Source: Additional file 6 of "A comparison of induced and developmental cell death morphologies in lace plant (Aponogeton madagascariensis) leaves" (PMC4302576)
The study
Lace plant leaves form holes by developmental programmed cell death. The authors apply heat, salt, acid or base at different strengths to leaf cells that would not normally die during hole formation (called NPCD cells), film them live, and compare their morphology with the developmental process.

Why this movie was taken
It is the middle dose of the salt series (100 mM, 400 mM, 2 M NaCl). A small piece of window-stage leaf was mounted in 400 mM NaCl and sealed under a cover slip; observation ran for 6 h or until cell death. Single panel, DIC light microscopy in colour, epidermal NPCD cells, no fluorescent marker. Green is chlorophyll in chloroplasts; pink, where present, is anthocyanin in vacuoles of the underlying mesophyll. Playback is about 300× in a video standardised to 1 min, so roughly 5 h in total. No clock or scale bar is visible in the first and last frames.

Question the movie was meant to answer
How do the plasma membrane, vacuole, chloroplasts, nucleus, vesicles and cell colour behave over time in 400 mM NaCl, and does this resemble developmental cell death?

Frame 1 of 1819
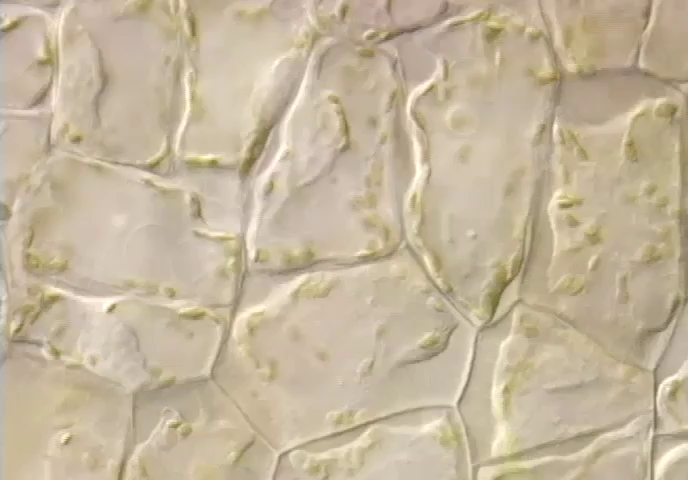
These are epidermal cells of a window-stage lace plant leaf, from a region that would normally survive hole formation. Each polygonal wall encloses a protoplast made up mostly of a large central vacuole, with the cytoplasm pressed into a thin layer that carries the chloroplasts, nucleus and vesicles. Normally, vacuolar solutes draw in water, and the resulting turgor holds the plasma membrane tight against the wall. The wall lets salt and water through, whereas the membrane passes water far faster than ions. 400 mM NaCl, about 0.8 osmolar, should therefore pull water out of the vacuole first, with Na⁺ and Cl⁻ toxicity probably building more slowly.

Turgor is already lost in many cells. Their protoplasts have pulled away from corners and along some walls, leaving clear, chloroplast-free gaps that are presumably filled with bathing solution, while the stiff walls keep their shape. The retreating edges are mostly concave or wavy, as expected when the membrane still sticks to the wall in places, so plasmolysis began before this frame. Chloroplasts remain green and discrete along these edges, and the pale, folded bodies in a few cells could be nuclei or creased protoplast surface. Plasmolysis requires a semipermeable membrane, so these cells were probably alive when they shrank; one frame cannot show whether they still are.

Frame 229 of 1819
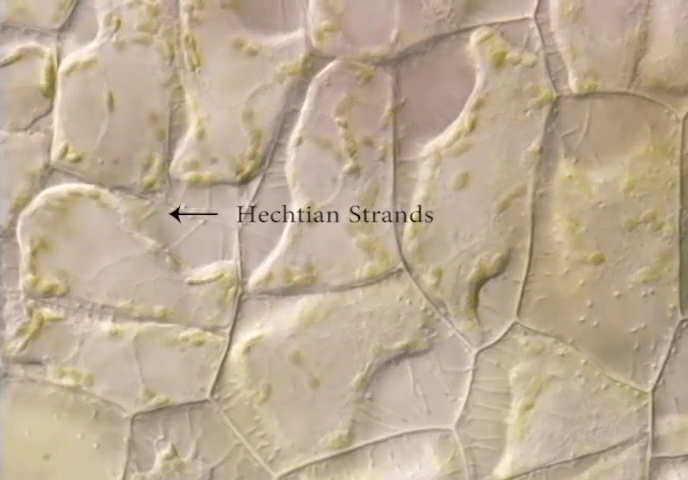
Over roughly the first 40 minutes, water loss deepens plasmolysis in most of these cells, but most of it happens early. The central cell and the left-hand cell pull back within a few minutes. The large cell low in the centre peels off its far corner over the first 10 to 15 minutes, and its neighbours reach nearly their smallest outlines by about 20 minutes. Only the right-hand cell keeps creeping for longer. In Arabidopsis, plasmolysis was likewise complete by 30 minutes in 0.8 M mannitol (PMC4844282). The staggering probably reflects local adhesion yielding at different times, as well as differences in cell solute content.

Fine threads, labelled Hechtian strands by the authors, now span many gaps. In other plants these are tubes of plasma membrane, often enclosing a little cytoplasm, still anchored to the wall. They hold part of the membrane surplus left by shrinkage, since membrane itself can hardly contract. Small beads over the vacated area at right could be membrane remnants, vesicles or surface material.

The smooth protoplast edges and discrete green chloroplasts suggest that the membranes still hold. The textured body in the small left-hand cell thins to a line as the protoplast shrinks, favouring a fold or pocket of protoplast surface over a nucleus there. In developmental death, by contrast, plasma membrane retraction follows vacuole collapse, which is not evident here.

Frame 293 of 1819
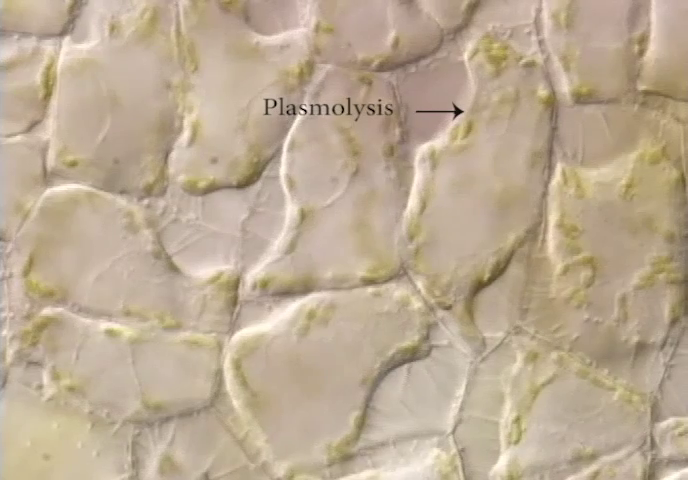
Plasmolysis is still in force, but over these roughly 10 minutes the protoplasts probably shrink only a little. Their edges move slowly at first, and most of the sudden late change is a refocus below the outer wall. Slow movement would fit cells nearing osmotic balance, as water loss concentrates the remaining vacuolar sap, though some edges may still be yielding.

The deeper view shows smooth, rounded protoplasts with discrete green chloroplasts along their margins, so the plasma membranes and probably the tonoplasts still hold. The right-hand cell has also detached, but its scalloped upper edge and spanning threads suggest that local wall anchors still resist rounding. Its scattered beads fade at this depth, so they lie near the outer wall and may be membrane left at attachment sites rather than vesicles inside the protoplast.

Pink remains visible through the vacated gap beside the labelled edge, consistent with mesophyll vacuoles underneath retaining anthocyanin. Vacuole collapse is still not evident.

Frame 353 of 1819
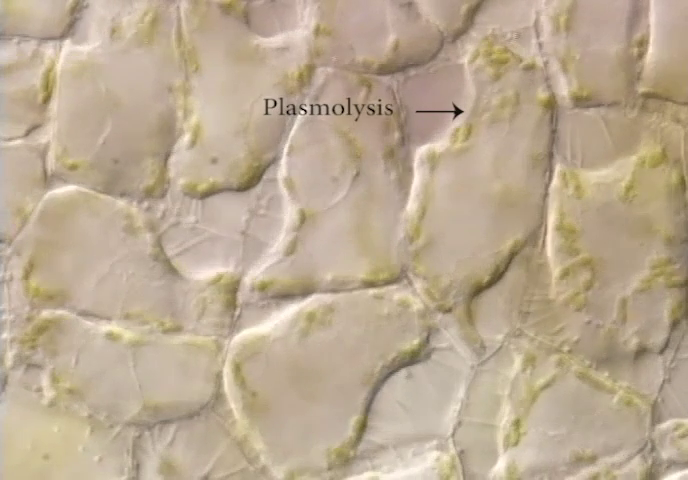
Plasmolysis has reached a near plateau: over these roughly 10 minutes the protoplasts hold almost the same outlines, including the large lower central cell that gave way late. The slight softening at the end is mainly a focus change. This strengthens the earlier reading that vacuolar sap is now close to osmotic balance with the bath. The protoplasts also do not visibly re-expand, so the cells are probably not taking up enough salt, or making enough solute, to draw water back in.

Threads still bridge the gaps, so wall anchors persist. Chloroplasts stay discrete and green and keep nearly the same places, which could mean that streaming is weak, though these plastids may simply be tethered. The curved boundary inside the central cell also persists. It could be a cytoplasmic sheet bordering a vacuole lobe, or a protoplast fold.

Vacuole collapse is still not evident, but stable outlines alone cannot prove that the cells are alive.

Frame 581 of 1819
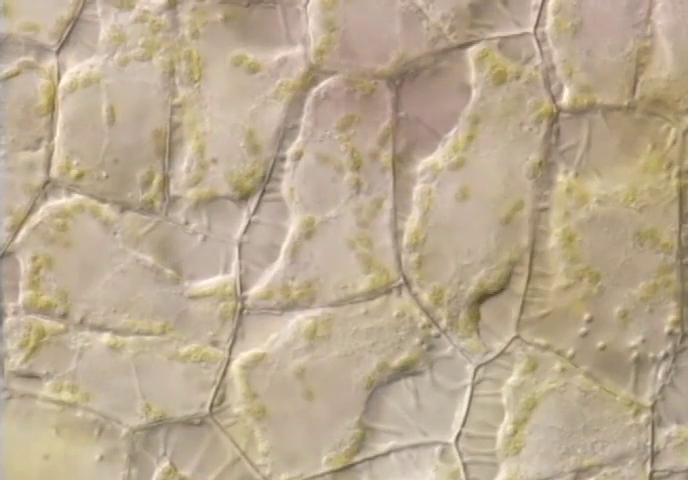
Plasmolysis stays on its plateau for roughly another 40 minutes. Most apparent change is a slow focus drift toward the outer wall, which exposes a different level of the same shrunken cells. Protoplast outlines matched to their neighbours barely move, with no clear re-expansion, so net water exchange remains small.

The chloroplasts do begin to change. At this outer level those of the central cell's right-hand neighbour were slender, pointed lenses in the first hour; now they are blunter and rounder, one going from about 2.6 times as long as wide to about 2. This could be early swelling as salt reaches the cytoplasm, although a plastid tilting flat against the wall would also look rounder.

Short, closely spaced threads link walls to protoplast edges, showing that plasma membrane anchors persist at many points. The right-hand cell's beads return to view, supporting their position near the outer wall.

In the central cell, the curved boundary now meets a row of chloroplasts and granules, favouring a cytoplasmic sheet bordering a vacuole lobe over a simple fold. This continued compartmentation fits intact tonoplasts; vacuole collapse is not evident, though viability remains untested.

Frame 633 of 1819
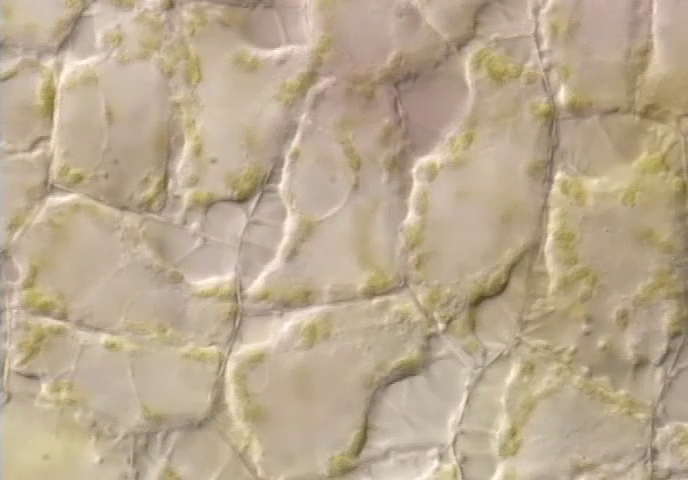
The cells hold their plasmolysed state for roughly another 9 minutes. Protoplast outlines and chloroplast positions barely shift until an abrupt refocus below the outer wall at the end, so net water movement remains small.

That deeper view helps show how the cells are organised. Chloroplasts that dotted the protoplast faces blur out, leaving clear interiors with green plastids along the margins. This supports a thin cytoplasmic layer around a large, still-separate vacuole. In the central cell, the curved boundary now traces much of a smooth, rounded compartment with chloroplasts against its outside, strengthening the vacuole-lobe reading, although a separate vacuole or subprotoplast is possible.

Threads also cross the gaps at this depth, some apparently branching, so wall anchors extend down the side walls. Pink persists beneath the exposed gap, consistent with underlying mesophyll vacuoles retaining anthocyanin. Vacuole collapse is still not evident, and viability remains untested.

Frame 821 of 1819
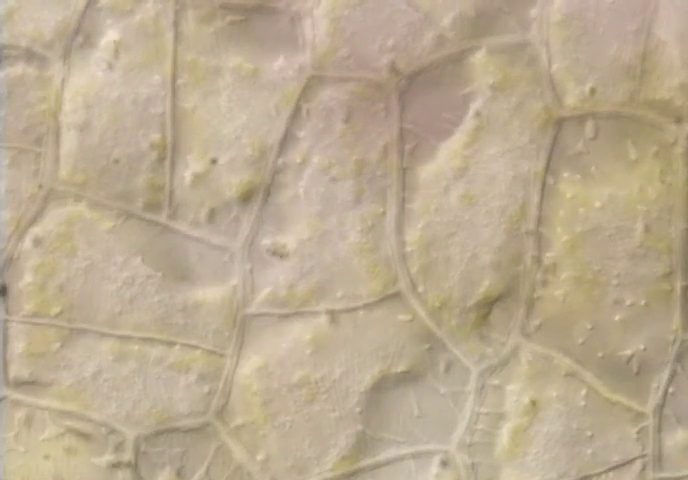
The cells remain plasmolysed for roughly another half hour. Most apparent change comes from focus climbing to the outer wall. The gap along the central cell's left wall seems to close, but the large gap in the lower central cell and the pink-backed one keep their outlines, so this is probably depth geometry rather than water re-entry.

At this level, many protoplasts show a finely granular face, probably cortical cytoplasm and membrane still lying against or just beneath the outer wall, although they have withdrawn from side walls. The right-hand protoplast differs: its green stays diffuse beneath sharply focused particles, suggesting it has also dropped away from its outer wall. Threads persist in the gaps.

Those particles now include short rods, with similar ones over other cells' protoplasts. This weakens my reading of them as membrane remnants; some could be surface bacteria or debris. Chloroplasts blur with focus, so their fading is not evidence of pigment loss. Vacuole collapse is not evident, though this level cannot exclude it.

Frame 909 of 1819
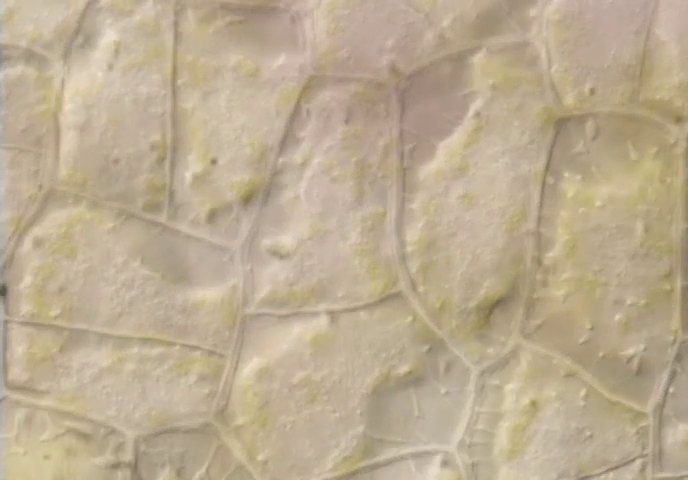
The cells stay plasmolysed for roughly another 15 minutes, but water has probably begun to return. Focus drops abruptly, then climbs back to the outer wall, sectioning the same protoplasts from inside outward. The gap beside the central cell's left wall reopens at depth and narrows again on the climb, so that apparent closure is mainly geometry. The gap at the far corner of the lower central cell is different: at comparable depth it is now about a tenth to a fifth narrower than on the plateau, and so is the one at its right-hand neighbour's lower corner. Since the bath is unchanged, slow re-expansion would mean that the protoplasts are gaining solute, most simply Na⁺ and Cl⁻ leaking in or being taken up.

At depth, the central cell still holds its smooth, rounded compartment, and the lower central cell has a clear interior ringed by green chloroplasts. A few more plastids and fine granules appear over that interior only as focus rises, placing them in thin cytoplasm under the outer membrane. This layering supports a vacuole still separate from cytoplasm.

The right-hand cell's chloroplasts sharpen below the level of its particles, so those lie above the protoplast. Threads persist; vacuole collapse is not evident, and viability remains untested.

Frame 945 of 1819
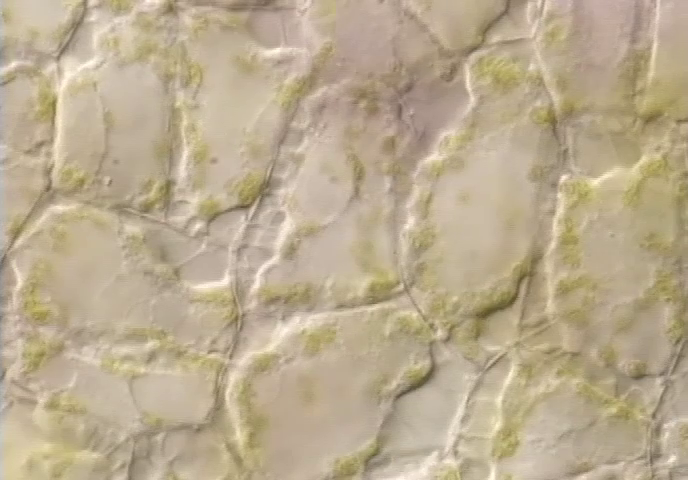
The protoplasts are re-expanding over these roughly 6 minutes. The sudden change at the end is a plunge well below the outer wall, but compared with earlier views at that depth the lower central cell's corner gap has lost about a third of its plateau width, and its right-hand neighbour's lower gap a little more than a third. Water can return in an unchanged 400 mM bath only if solute has entered or been made inside, so salt probably now crosses the membranes. Expansion itself still requires membranes that hold most of their contents.

At depth, the plasma membranes form smooth, continuous edges around clear interiors, with discrete green chloroplasts packed along the margins. In the lower central cell, two plastids that were sharp over the interior blur in place, supporting thin cytoplasm above a still-intact vacuole. The central cell keeps its rounded compartment, and thin partitions show inside two left-hand cells. One lies where that cell's textured body was when the cells first shrank, so a fold or pocket of the protoplast surface is as likely as a sheet between vacuole lobes.

Beside the central cell, wall and membrane are joined by a branching, net-like set of threads, so anchorage persists down the side wall. Viability remains untested.

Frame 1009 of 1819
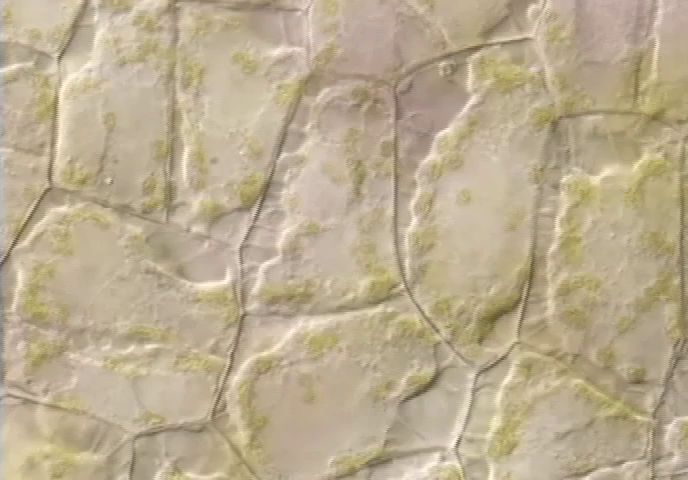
The protoplasts keep re-expanding for roughly another 10 minutes. The lower central cell's corner gap shrinks to a little over half its plateau width and its right-hand neighbour's lower gap to about half, too much for the climb in focus to explain. In this neighbour, cytoplasm and chloroplasts now occupy much of the lower corner that the protoplast had vacated. Continued swelling in constant salt fits gradual entry of Na⁺ and Cl⁻ with water following, the reverse of the first half hour.

The lower central cell shows many fine granules near the outer wall, probably vesicles or small organelles in cortical cytoplasm. They are more numerous than in earlier views with the wall equally sharp, so focus reveals them but they also seem to be accumulating. Chloroplasts that were pointed lenses earlier are now blunt and rounded, several with a pale centre, consistent with swelling.

That cell's two interior plastids resharpen in the same places, supporting thin cytoplasm above a still-separate vacuole. Threads still cross its gap; in other plants, such strands are taken back into the expanding protoplast (PMC4844282). Vacuole collapse is not evident; viability remains untested.

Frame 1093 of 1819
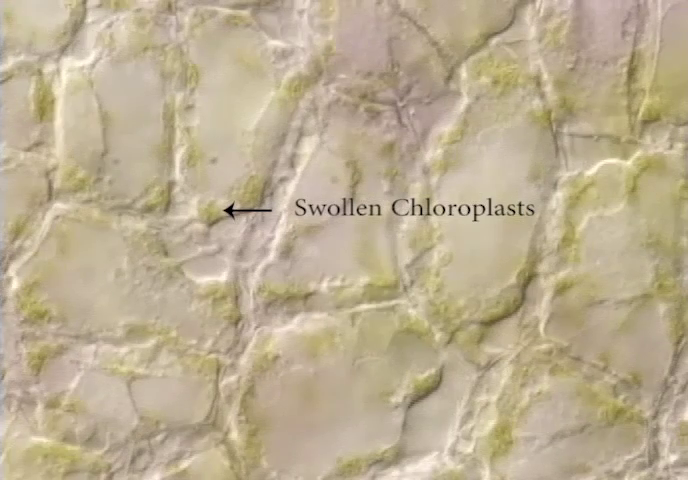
Re-expansion continues over roughly another 14 minutes: at depth, the lower central cell's corner gap is down to about 40% of its plateau width, and its right-hand neighbour's lower gap to about a quarter. In the same period the authors mark swollen chloroplasts at the lower end of an upper-left cell. In a cell that has lost water, plastids would be expected to shrink, so swelling of both protoplasts and plastids suggests that Na⁺ and Cl⁻ are entering, first past the plasma membrane and perhaps through plastid envelopes too. That would add ionic damage to osmotic stress; in Opuntia, high salt clumps chloroplasts and damages thylakoids (PMC5561099). The marked plastids form a crowded green clump. A plastid that can be followed in the neighbouring cell has already rounded to about 1.6 times as long as wide, with little change in outline area, so shape changes more clearly than size.

The lower central cell's granules blur out at depth, placing them in cortical cytoplasm, while membrane edges remain smooth around clear interiors. The right-hand protoplast shows internal boundaries, probably between vacuole lobes, pockets or subprotoplasts. The anthocyanin behind the upper gap stands out less than before, possibly because underlying mesophyll is also losing pigment. Vacuole collapse is not evident.

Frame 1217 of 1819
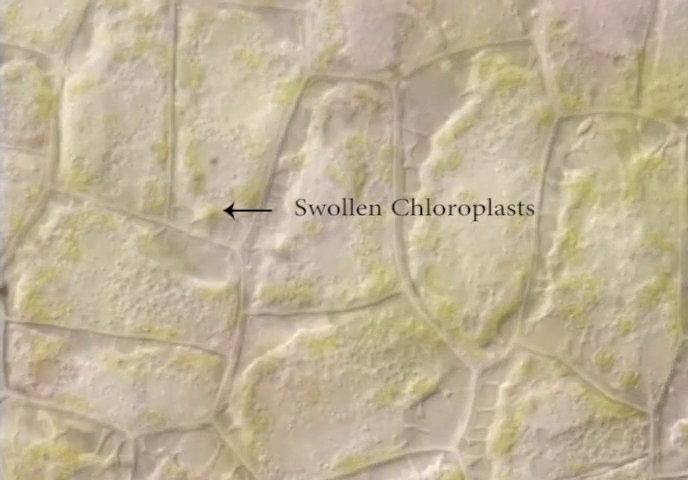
The right-hand cell gives the clearest event of these roughly 20 minutes. The top of its protoplast bulges as a smooth dome into the gap it had vacated, rises steadily, and by about 18 minutes can no longer be distinguished from the wall end of the cell, leaving clumped chloroplasts on either side. A smooth dome pushing outward looks like a swelling vacuole stretching a thin cytoplasmic cover, and fits water entry after salt uptake. Its disappearance could mean contact with the wall or a burst bulge. In the lower central cell, expansion has nearly stopped.

Focus climbs from deep in the cells to their outer wall, so many granules are simply being revealed. They are also denser in the lower central cell than at comparable wall focus earlier, so vesicles or small organelles are probably accumulating in its cortical cytoplasm. That cell's clear interior and same two plastids still fit a thin cytoplasmic layer above a separate vacuole.

The marked chloroplast clump keeps its place but softens as focus rises. Elsewhere green clusters barely move, so streaming is weak or the plastids are tethered.

Ladder-like threads still cross the gap between the lower central cell's wall and its right-hand neighbour's protoplast. General vacuole collapse is not evident.

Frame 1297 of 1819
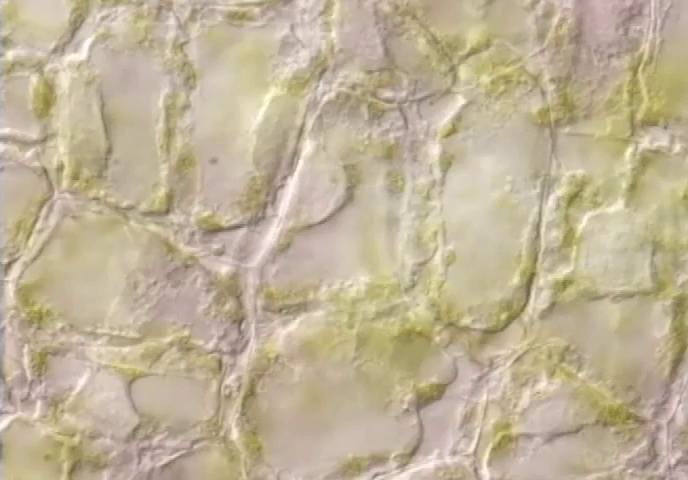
Over roughly another 13 minutes the lower gaps change little, but the gap behind which anthocyanin showed keeps narrowing as the central cell's right-hand neighbour expands into it. Its pink also fades to match its surroundings, while the gap beside the lower central cell becomes slightly redder. Mesophyll vacuoles may therefore be leaking anthocyanin that spreads through the tissue, although a changing light path cannot be excluded. A pink patch at the upper right stays pink, so any loss is uneven.

Early on, chloroplasts in the central cell and its neighbour resolve as rounded, pale-centred, almost ring-like bodies. They were slender lenses at this level in the first hour, so rounding and probably swelling extend beyond the marked cluster.

Focus then rises above the outer walls, where rods and a compact clump sharpen while the protoplasts blur. They lie on the leaf surface, probably bacteria or debris, so my reading of the right-hand cell's particles as membrane remnants now looks mostly wrong.

A final plunge shows smooth membranes still enclosing clear interiors lined with green plastids. The central cell's rounded compartment persists, and partitions stand out in the upper-left and right-hand cells, between vacuole lobes, pockets or subprotoplasts. This argues against widespread vacuole collapse so far.

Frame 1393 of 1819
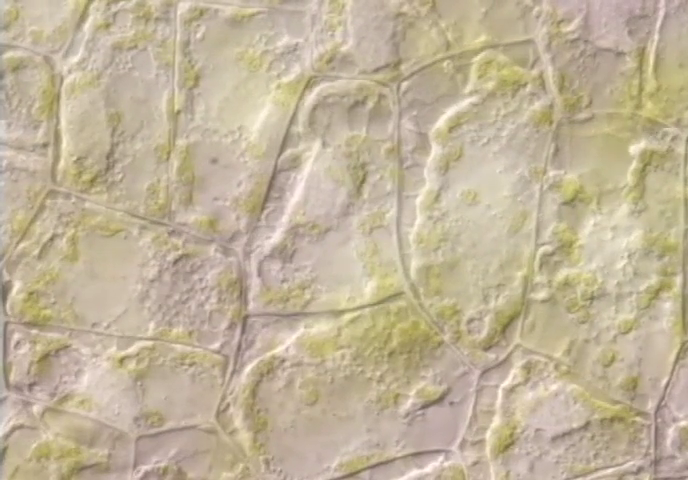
The central cell's right-hand neighbour keeps expanding into its upper gap over roughly another 16 minutes, while the lower gaps hold nearly steady, so cells and even ends of one cell swell at different times. Focus climbs smoothly from interiors toward the outer wall, so much of what appears is being revealed. The central cell's rounded compartment fades while chloroplasts and granules sharpen above it, placing thin cytoplasm over it. Granules over the lower central cell are nevertheless denser than on climbs two hours into the movie, so they have probably accumulated.

Below the right-hand cell's square compartment, blurred green spots resolve in place into rounded chloroplasts reaching almost to the lower wall, at nearly the level where the walls sharpen. Its protoplast therefore probably occupies much of the cell, so the sharp edge I took as evidence that it had sunk is more likely an internal boundary or a pocket edge.

Several of these plastids are plump and pale-centred, compatible with salt-induced swelling. A ring-like body at the neighbour's lower tip could be a vesicle or the nucleus. Threads still bridge the remaining gaps. Clear interiors last until granules cover them on the climb, so vacuole collapse is not evident.

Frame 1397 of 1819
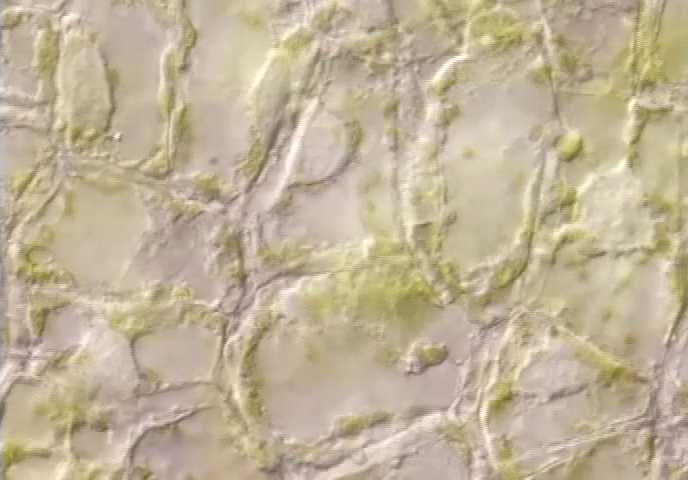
Only about 40 seconds pass. The specimen is recentred, so all cells jump together, and focus plunges from near the outer wall into the protoplasts; neither is a biological movement, and no sudden shrinkage or vacuole collapse is seen.

The central cell's rounded compartment returns with chloroplasts along its outer border, while the granules and plastids over several other vacuoles blur out. This again fits thin outer cytoplasm covering separate vacuoles or vacuole lobes. In the right-hand cell, a sharp-edged compartment stands out while the plastids below it blur in place, supporting the corrected reading that its edge is an internal boundary rather than the sunken protoplast surface.

In the neighbour between them, a smooth, plastid-lined boundary still encloses a large clear oval, with a second line near its left edge and a short partition near its base. The band between could be a small vacuole lobe or subprotoplast, or the protoplast may simply slope inward with depth. Its large vacuole therefore still looks intact. Chloroplasts remain green, but neither further swelling nor viability can be judged from this brief refocus.

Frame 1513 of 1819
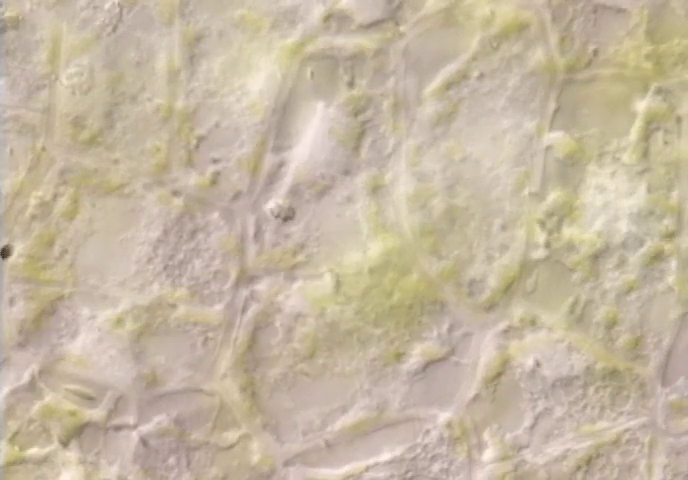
Over roughly another 19 minutes focus climbs from the protoplast interiors to the outer wall, so many granules spreading over the vacuoles are being revealed. They are probably vesicles and small organelles in cortical cytoplasm.

One change is not optical. About 13 minutes in, the left part of the lower right protoplast shifts within a minute or two while its neighbours stay still, and its edge moves toward the wall. Coarse beads then stand beside a smoother area. A local yielding of membrane or wall anchors, or the rupture of a small vacuole compartment, would act at this speed; the cell's main compartment remains.

The upper gap of the central cell's right-hand neighbour narrows further early on and then stops changing, so re-expansion seems to be ending. Halfway up the climb, the right-hand cell's chloroplasts resolve beneath its square compartment, again supporting cytoplasm outside an internal boundary. A smooth, plastid-free pocket in that cell's lower corner is probably a remaining plasmolytic gap or a separate vacuole compartment.

The ring-like body at the neighbour's lower tip returns before blurring, fitting a persistent vesicle or the nucleus. Chloroplasts look paler as they defocus, which is not evidence of pigment loss.

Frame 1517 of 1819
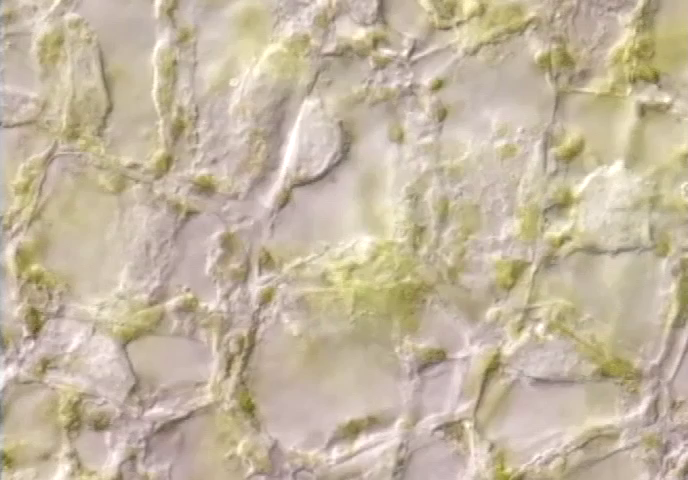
About 40 seconds pass, and the sweeping change is a focus plunge from the outer walls into the cells, too sudden and field-wide to be a coordinated collapse. What the deep view shows differs from the last one.

The central cell's right-hand neighbour has lost the smooth, plastid-lined oval that filled it about 15 to 20 minutes earlier. Scattered plastids and irregular fragments now lie where its lower end was. A deeper plane could contribute, but the central cell's compartment looks much as it did before, so this neighbour's large compartment has probably broken down or drawn away in the meantime.

Elsewhere the granules over the interiors blur out, and clear spaces reappear, edged by clumped, still-green chloroplasts, so other vacuoles probably remain separate. The compact clump over the central cell also disappears, again fitting surface material.

The central cell's rounded compartment shows a finely textured face, sits against the bright side wall, and has chloroplasts along its inward-bulging edge. Similar textured areas bulge from walls in the right-hand and lower cells. Some may be plasmolytic pockets, where membrane curves around bathing solution and wall-bound strands create the texture, rather than vacuole lobes or subprotoplasts.

